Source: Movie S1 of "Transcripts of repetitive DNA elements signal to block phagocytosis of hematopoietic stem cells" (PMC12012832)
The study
The authors use live zebrafish embryos, with mouse and human cells, to ask how macrophages treat newly formed haematopoietic stem and progenitor cells (HSPCs). A macrophage may engulf an HSPC completely (the authors call this "dooming") or take a small portion of its material without killing it ("grooming").

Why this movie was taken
It belongs to the opening experiments on reactive oxygen species (ROS) in HSPCs. Green is mpeg (macrophages), red is Runx1 (HSPCs), white is the CellROX probe (ROS). No drug or mutation is mentioned for it. The reporters are probably mpeg1:EGFP and runx1+23:mCherry; the age (probably about 3 days) and the region (probably the tail blood-forming tissue) are not stated for this movie. Single panel, 8 frames; the printed clock runs from 0 to about 55 min. Scale bar 50 µm.

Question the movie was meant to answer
How do macrophages and HSPCs behave towards each other over time, and does this relate to the ROS signal in the HSPCs?

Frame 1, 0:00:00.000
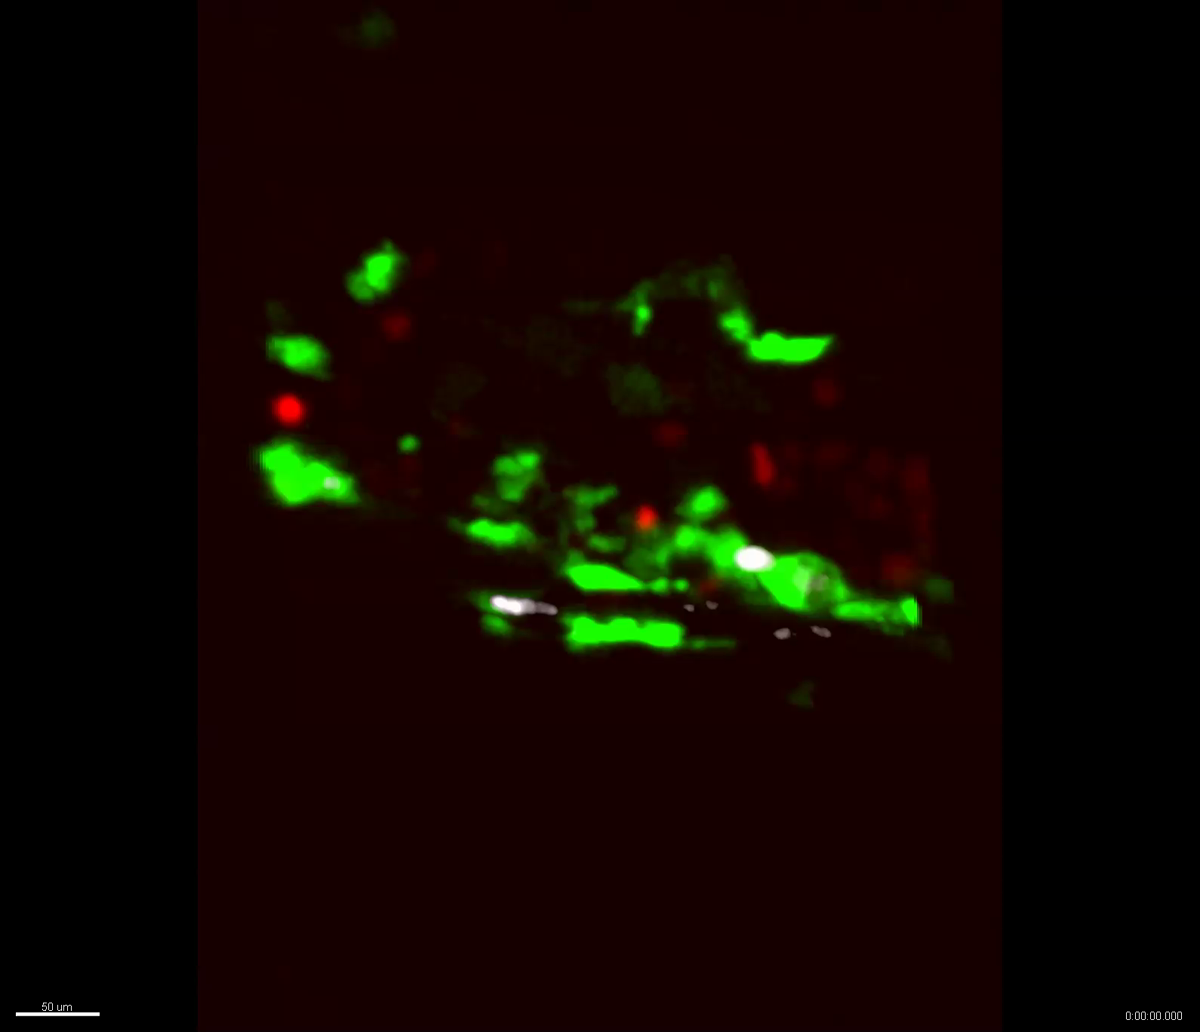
Macrophages and newly formed HSPCs share a vascular niche here, probably the tail blood-forming tissue, where in zebrafish HSPCs arrive by the circulation, lodge among endothelial and stromal cells, and divide. Resident macrophages patrol this niche and scan the stem cells' surfaces. Other work links surface calreticulin, which rises with ROS, to the outcome of these contacts, either a small bite that spares the HSPC or complete engulfment, and lowering ROS reduced the contacts (PMC9524573). CellROX, which fluoresces when oxidised, is therefore added to ask whether oxidised HSPCs draw macrophage attention.

At the start, mpeg-positive macrophages already crowd the tissue. Many are stretched into parallel strips tens of micrometres long, probably fitted along vessel walls, while others are compact or branched. Two rounded HSPCs express the Runx1 reporter strongly: one sits in the gap between two macrophages at one end of the tissue, the other beside the main macrophage cluster. Weaker Runx1 cells are scattered elsewhere. Neither bright HSPC carries obvious CellROX signal. The strongest ROS instead overlaps macrophages, as a cell-sized oval body in the cluster and an elongated streak beside a fainter cell. The large cluster macrophage also has a dim hollow, about 15 µm across, with weak CellROX and a trace of Runx1 signal, so it may already hold an ingested cell. The macrophages' own oxidants, ingested material, or an oxidised cell lying above or below them would also fit; one view cannot separate these. No engulfment or bite can be identified yet.

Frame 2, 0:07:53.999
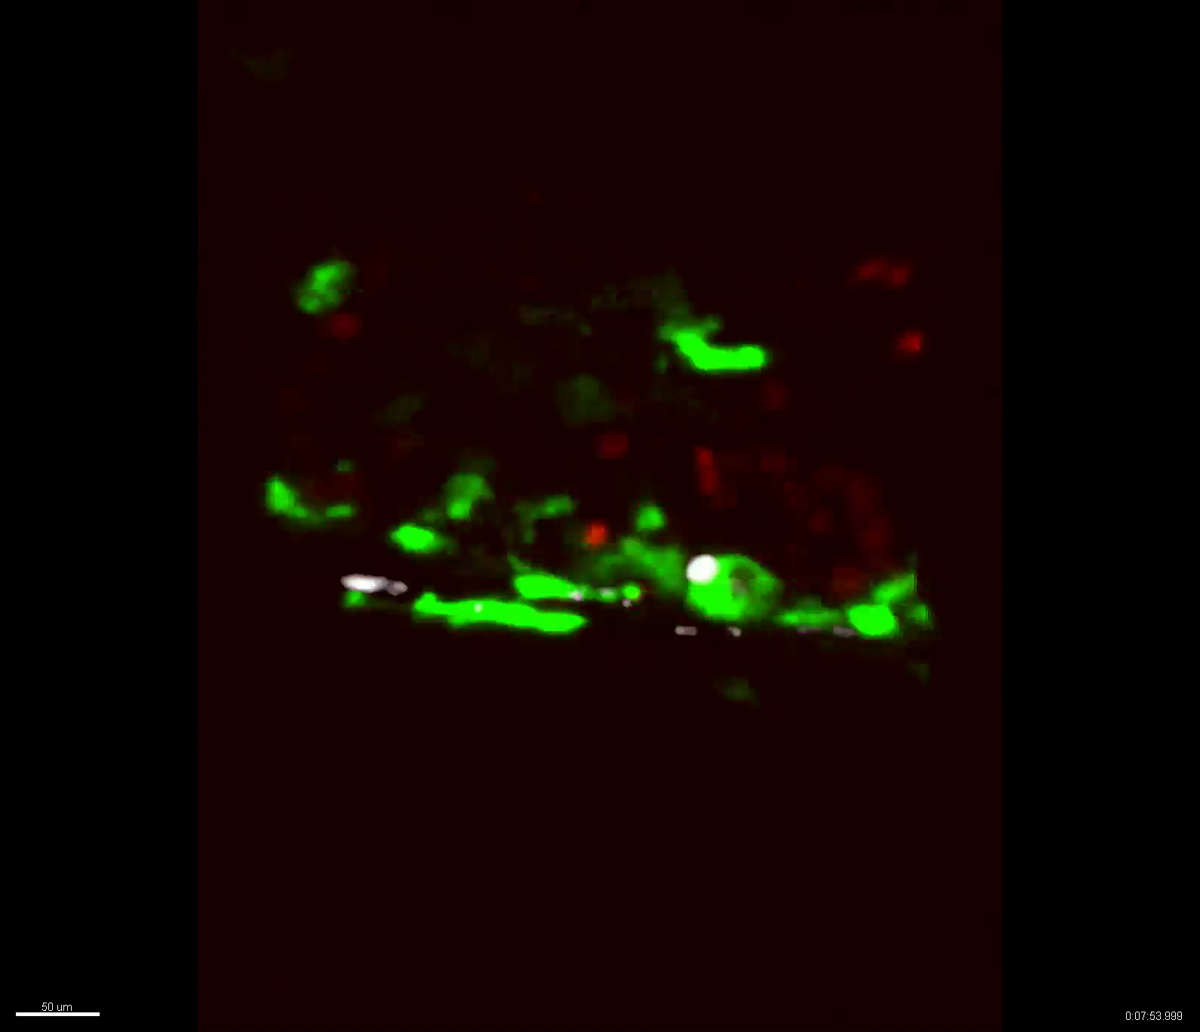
The macrophages are remodelling while the HSPC near the main cluster stays put and intact. The tissue as a whole has drifted about 30 µm, carrying the end HSPC and its nearest macrophage out of the imaged region, so that HSPC's disappearance is not evidence of engulfment. The Runx1 cells new at the opposite edge probably came into view the same way.

Beyond that drift, the lowest strip-like macrophage has lengthened and its leading tip has advanced about 60 µm, consistent with crawling along a vessel wall. The elongated ROS body and the faint macrophage fragment beside it have moved just as far and still lie immediately ahead of that tip. The crawling macrophage may therefore be carrying oxidised material at its front, though chance alignment of separate cells is possible.

In the cluster, the large macrophage has rounded up around its dim hollow, which keeps a weak CellROX signal, as a phagosome or vacuole would. The bright oval ROS body remains at its edge; no clear Runx1 shows there, but the CellROX signal is strong enough to hide it. The nearby HSPC keeps its round shape, macrophage neighbours and lack of obvious ROS, so this contact shows neither dooming nor grooming yet.

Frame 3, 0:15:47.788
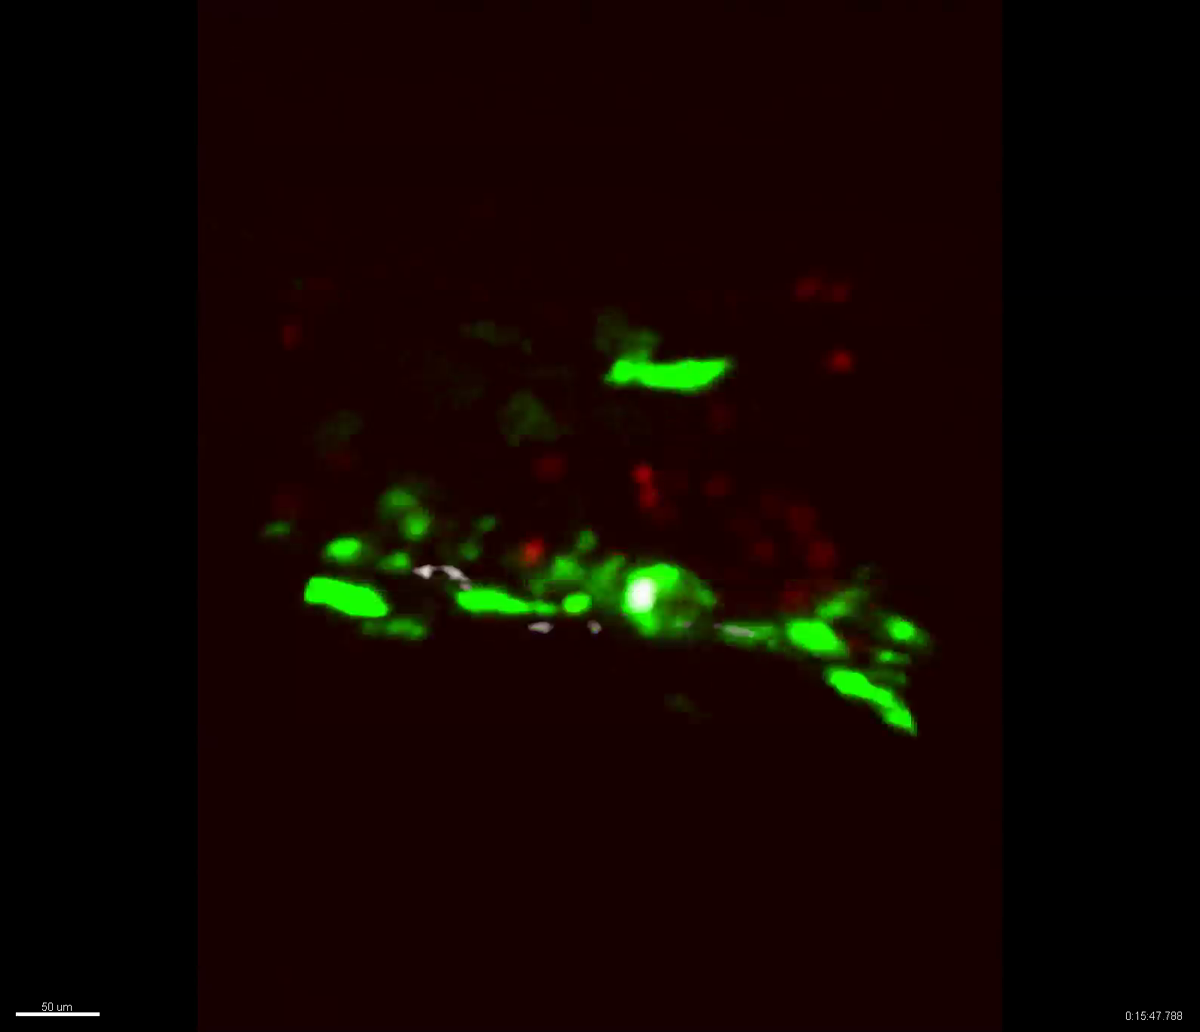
The large macrophage in the cluster appears to be enclosing the oval ROS body. The body sat on its rim and is now bordered by mpeg-positive cytoplasm on all sides, a shift of only several micrometres relative to the cell. Uptake of oxidised material would explain this, but so would the macrophage spreading over the body or rotating in the projected view. The CellROX signal is too strong to tell whether weak Runx1 lies beneath it, so the body could be an oxidised HSPC or oxidised debris. The hollow beside it persists, less sharply outlined.

The tissue has drifted about another 40 µm, which accounts for Runx1 cells lost and gained at its ends. Beyond that, the upper macrophage has straightened and extended along its axis, while the lowest strip has apparently shortened to a compact cell near the trailing end of the view, as in crawling by extension and retraction. Another bright strip-like macrophage has entered at the opposite end, below the cluster's level. A macrophage now occupies the elongated ROS streak's expected place, without the streak, weakening my suggestion that the crawling cell carried it; a thinner streak lies behind that cell.

The bright HSPC remains intact beside its macrophage neighbours, without obvious ROS.

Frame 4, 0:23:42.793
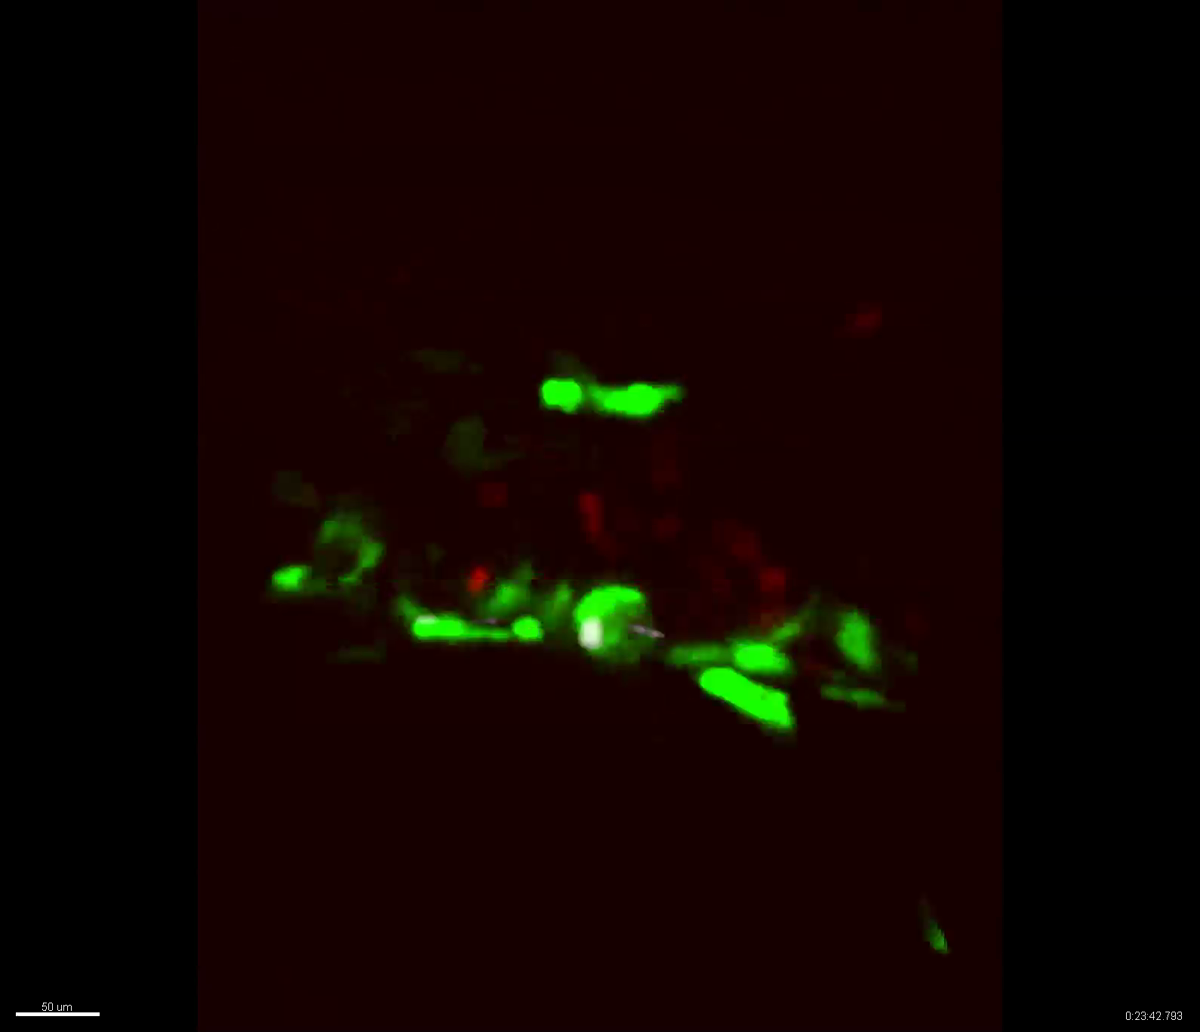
The macrophages rearrange quickly while the Runx1 cells hold their places, suggesting the HSPCs stay lodged in the niche. The bright HSPC and a fainter pair follow the same tissue drift, nearly 40 µm. The bright HSPC is intact at an unchanged distance from its macrophage neighbour, without obvious ROS.

The oval ROS body has shifted roughly 8 µm relative to that HSPC and lies again at the cluster macrophage's margin, so my earlier suggestion of enclosure is not supported; rotation or overlap may explain it. Cytoplasm now caps one side of this macrophage, and its hollow is less distinct. Another macrophage has opened into a ring around a dim centre with no clear Runx1 or ROS, perhaps a vacuole or simply a curved cell.

The upper macrophage has become two masses joined by a faint bridge, through stretching, division or two touching cells separating. The earlier lowest strip is no longer seen, having probably left the view or its depth. The strip-like macrophage that came in at the opposite end has crawled about 45 µm toward the cluster. Thin ROS streaks come and go between frames, too transient to assign to HSPCs.

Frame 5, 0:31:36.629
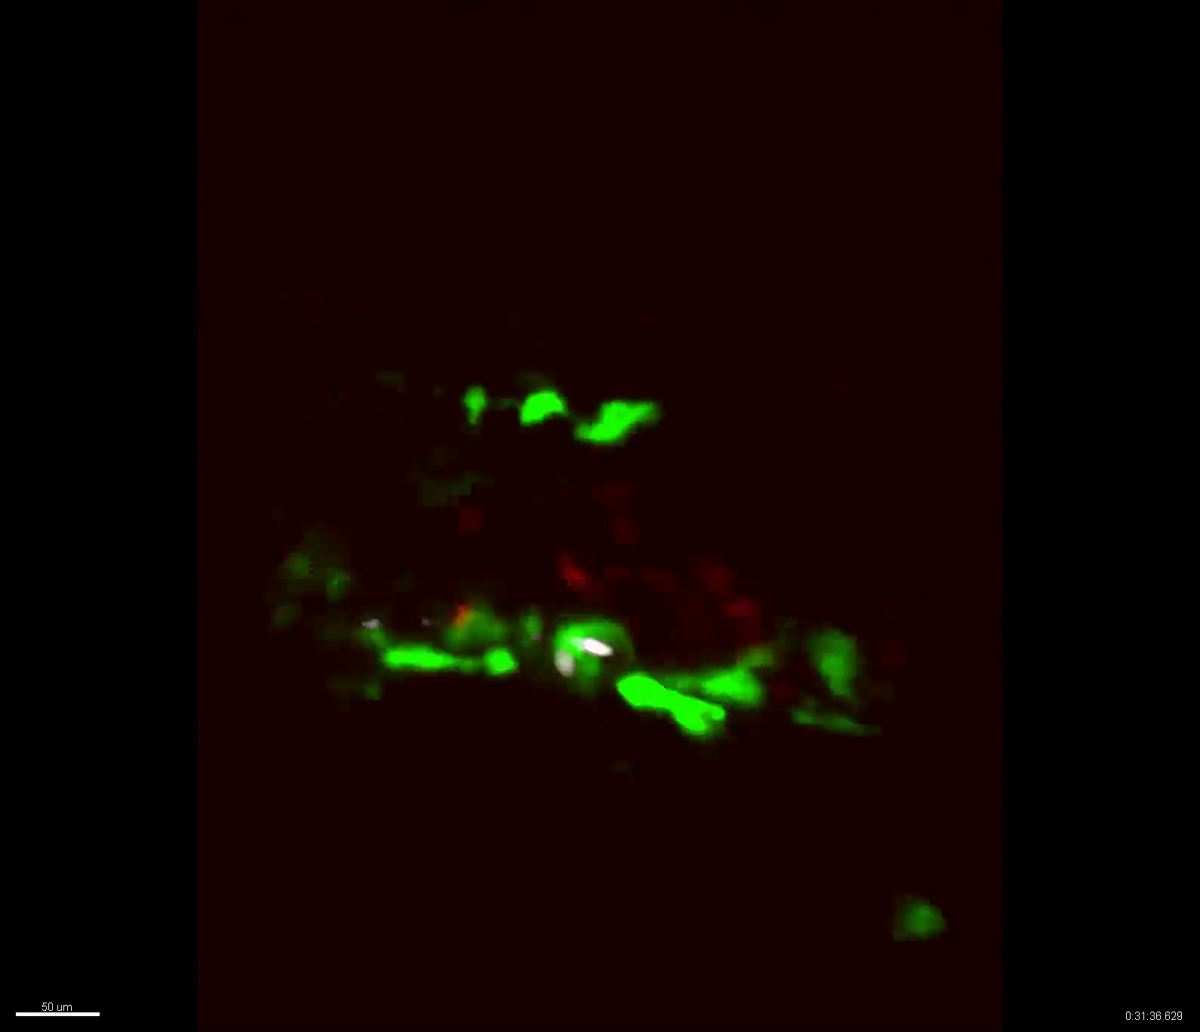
The bright HSPC and its neighbouring macrophage have come into close apposition, the first candidate contact on this cell. After allowing for roughly 23 µm of tissue drift, their centres have closed from about 20 to 10 µm or less, and each seems to have shifted. Mpeg now overlaps much of the HSPC's Runx1 signal, mainly on its lower side. This fits a macrophage probing a stem cell, but stacking in depth would look the same. The HSPC is not enclosed, no Runx1 material has clearly moved into the macrophage, and the HSPC still lacks obvious ROS, so neither outcome can be called.

A second, elongated Runx1 cell (previously called the fainter pair) has apparently moved about 24 µm beyond drift toward the cluster macrophage, while weaker Runx1 cells nearby kept their places. Crawling at roughly 3 µm per minute would explain this, so not every HSPC is fixed in the niche. It carries no obvious ROS.

The cluster macrophage now overlaps a second, brighter ROS streak, while the oval body keeps its place but dims. With less CellROX, a trace of Runx1 signal appears in the oval body and not in the streak, so an oxidised Runx1 cell is a possibility at the limit of detection. The streak may be newly oxidised material or the earlier neighbouring streak moved inward.

The lowest macrophage has crawled about 35 µm more, nearly reaching the cluster macrophage. The ring-like macrophage has lost its outline, which favours a transiently curved cell over a stable vacuole.

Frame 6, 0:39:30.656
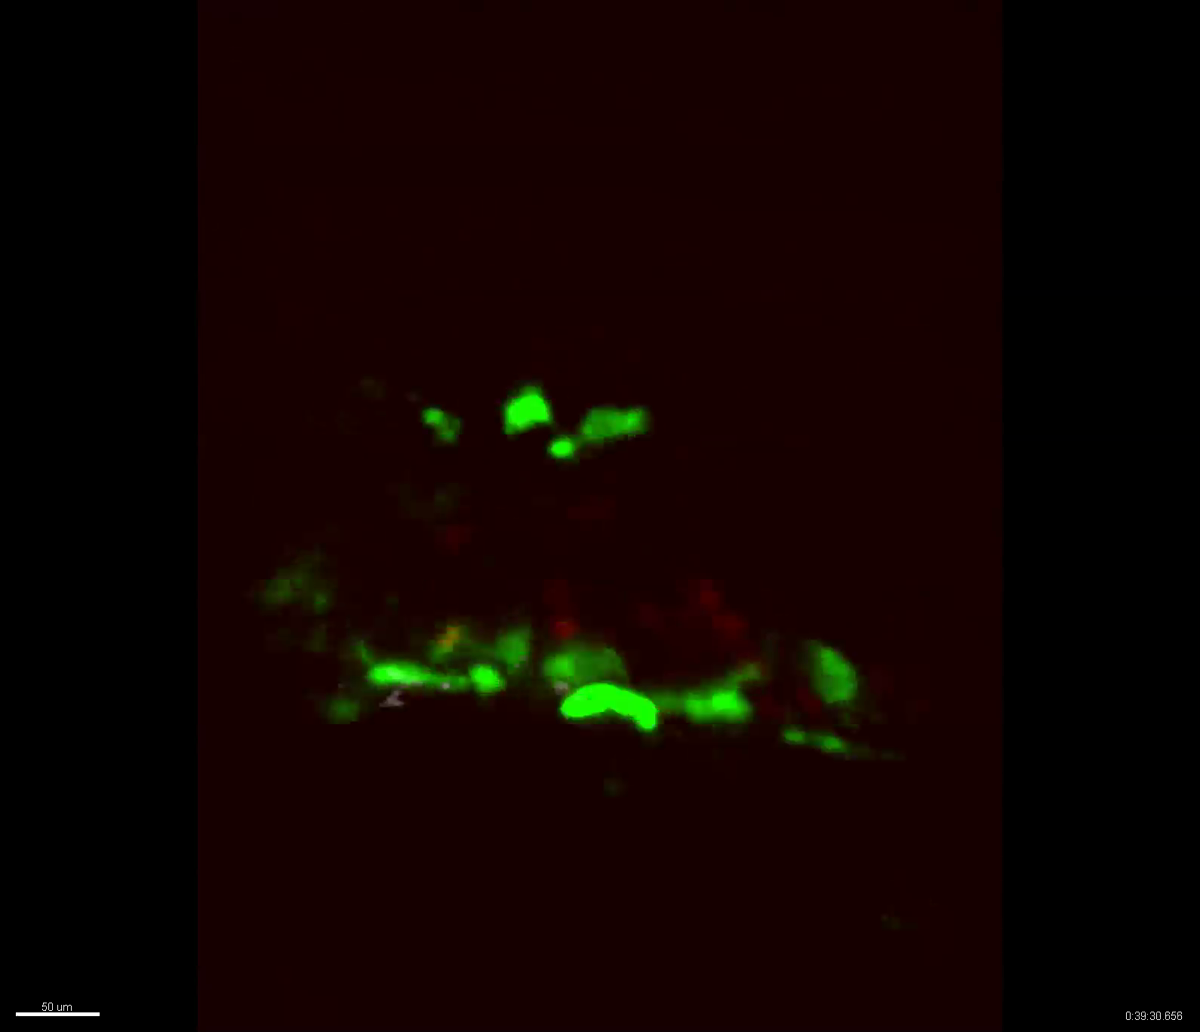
The bright HSPC and its macrophage remain in close contact: mpeg signal now overlaps essentially all of the Runx1 signal. The HSPC follows the roughly 13 µm tissue drift, so the macrophage has probably spread across it. Runx1 is dimmer and patchier, which could mean covering, early uptake or damage. Other cells dim too, however, so bleaching or a shift in depth may contribute. No separate Runx1 fragment or complete enclosure shows, and this HSPC still lacks obvious ROS.

The second Runx1 cell has moved about another 23 µm beyond drift and now touches the cluster macrophage's upper edge, a probable second contact. Its steady approach suggests that the HSPC came to the macrophage, whose own body followed the tissue; slow flow in a vessel could also carry it. It has no obvious ROS.

The lowest macrophage has crawled about 30 µm beyond drift and now arches against the cluster macrophage. Meanwhile the bright ROS streak has vanished and the oval body is a faint remnant at the margin. Rapid degradation or export is possible, but loss from the imaged depth is as likely, so the streak cannot be counted as ingested material. Weak new CellROX signal lies on and under one end of the long macrophage below the bright HSPC.

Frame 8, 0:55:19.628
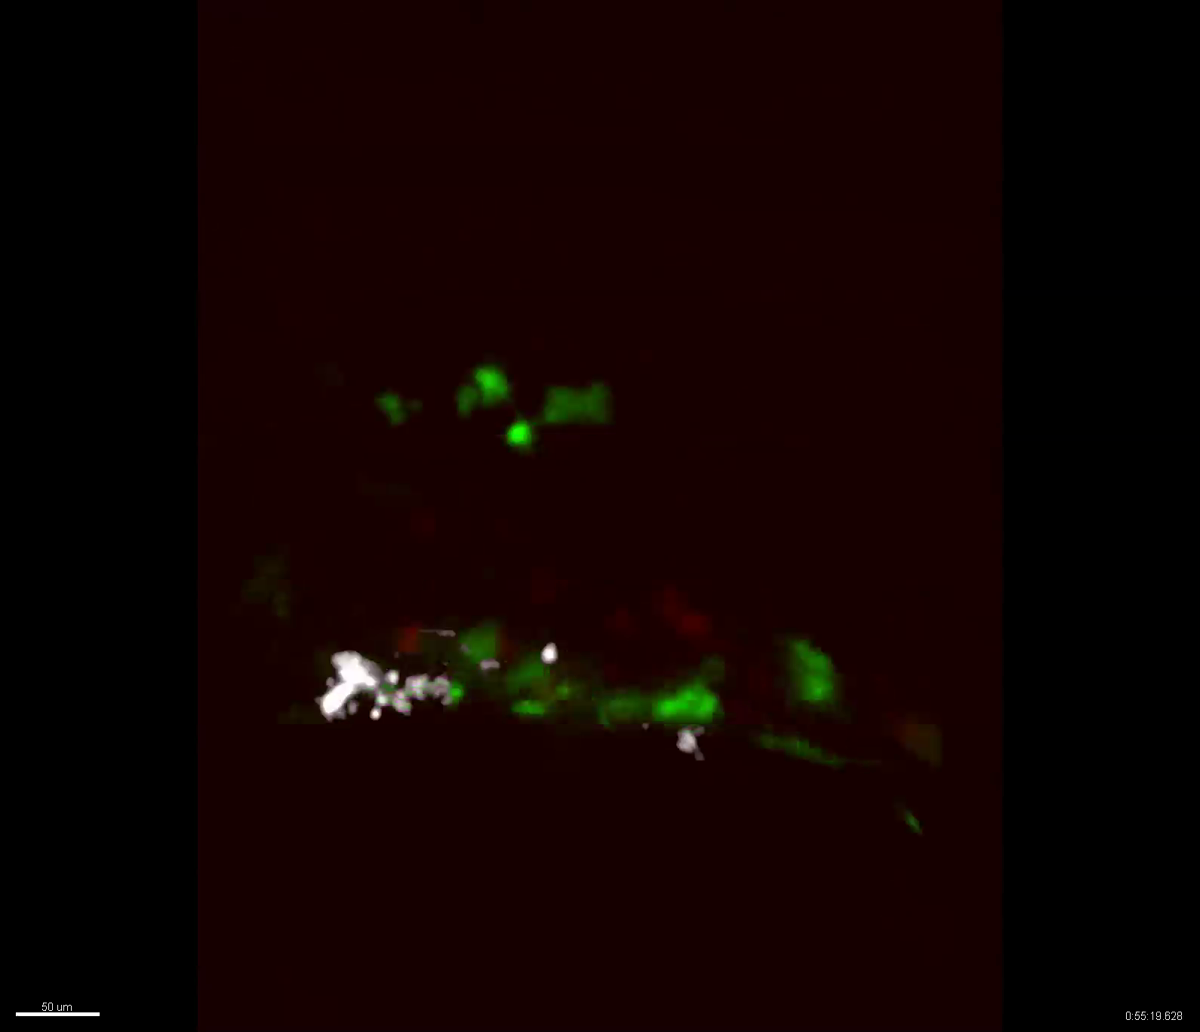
The bright HSPC has outlasted its close contact with a macrophage. It follows the roughly 23 µm tissue drift; mpeg overlaps less than half of it at 0:47 and almost none at 0:55, so complete engulfment is not supported. A macrophage that withdrew, or one at another depth, would explain the earlier overlap, although general fading of mpeg exaggerates the separation. A small bite is still possible, but no Runx1 fragment marks one.

The second Runx1 cell gives the stronger engulfment candidate. At 0:47 Runx1 signal overlaps the cluster macrophage and the arched one against it, about 27 µm beyond drift from where the cell touched their edge. By 0:55 only a faint Runx1 trace remains among weak mpeg fragments. Uptake fits, but so does an HSPC passing over or under the macrophages, and bleaching may account for the loss.

CellROX meanwhile rises in two steps along the long macrophage near the bright HSPC: a clump covers one end at 0:47, then very strong granular signal, about three times the area, runs along most of the cell by 0:55, leaving mpeg mainly at the other end. An oxidative burst, ingested oxidised material or a dying macrophage would fit, though probe aggregates or overlying debris would look similar. The bright HSPC's body stays free of clear signal. Smaller ROS bodies adjoin other macrophages.

The arched macrophage is still bright at 0:47 and largely gone eight minutes later, by departure, death or a depth shift. The strongest ROS lies on macrophages, not on either followed HSPC.

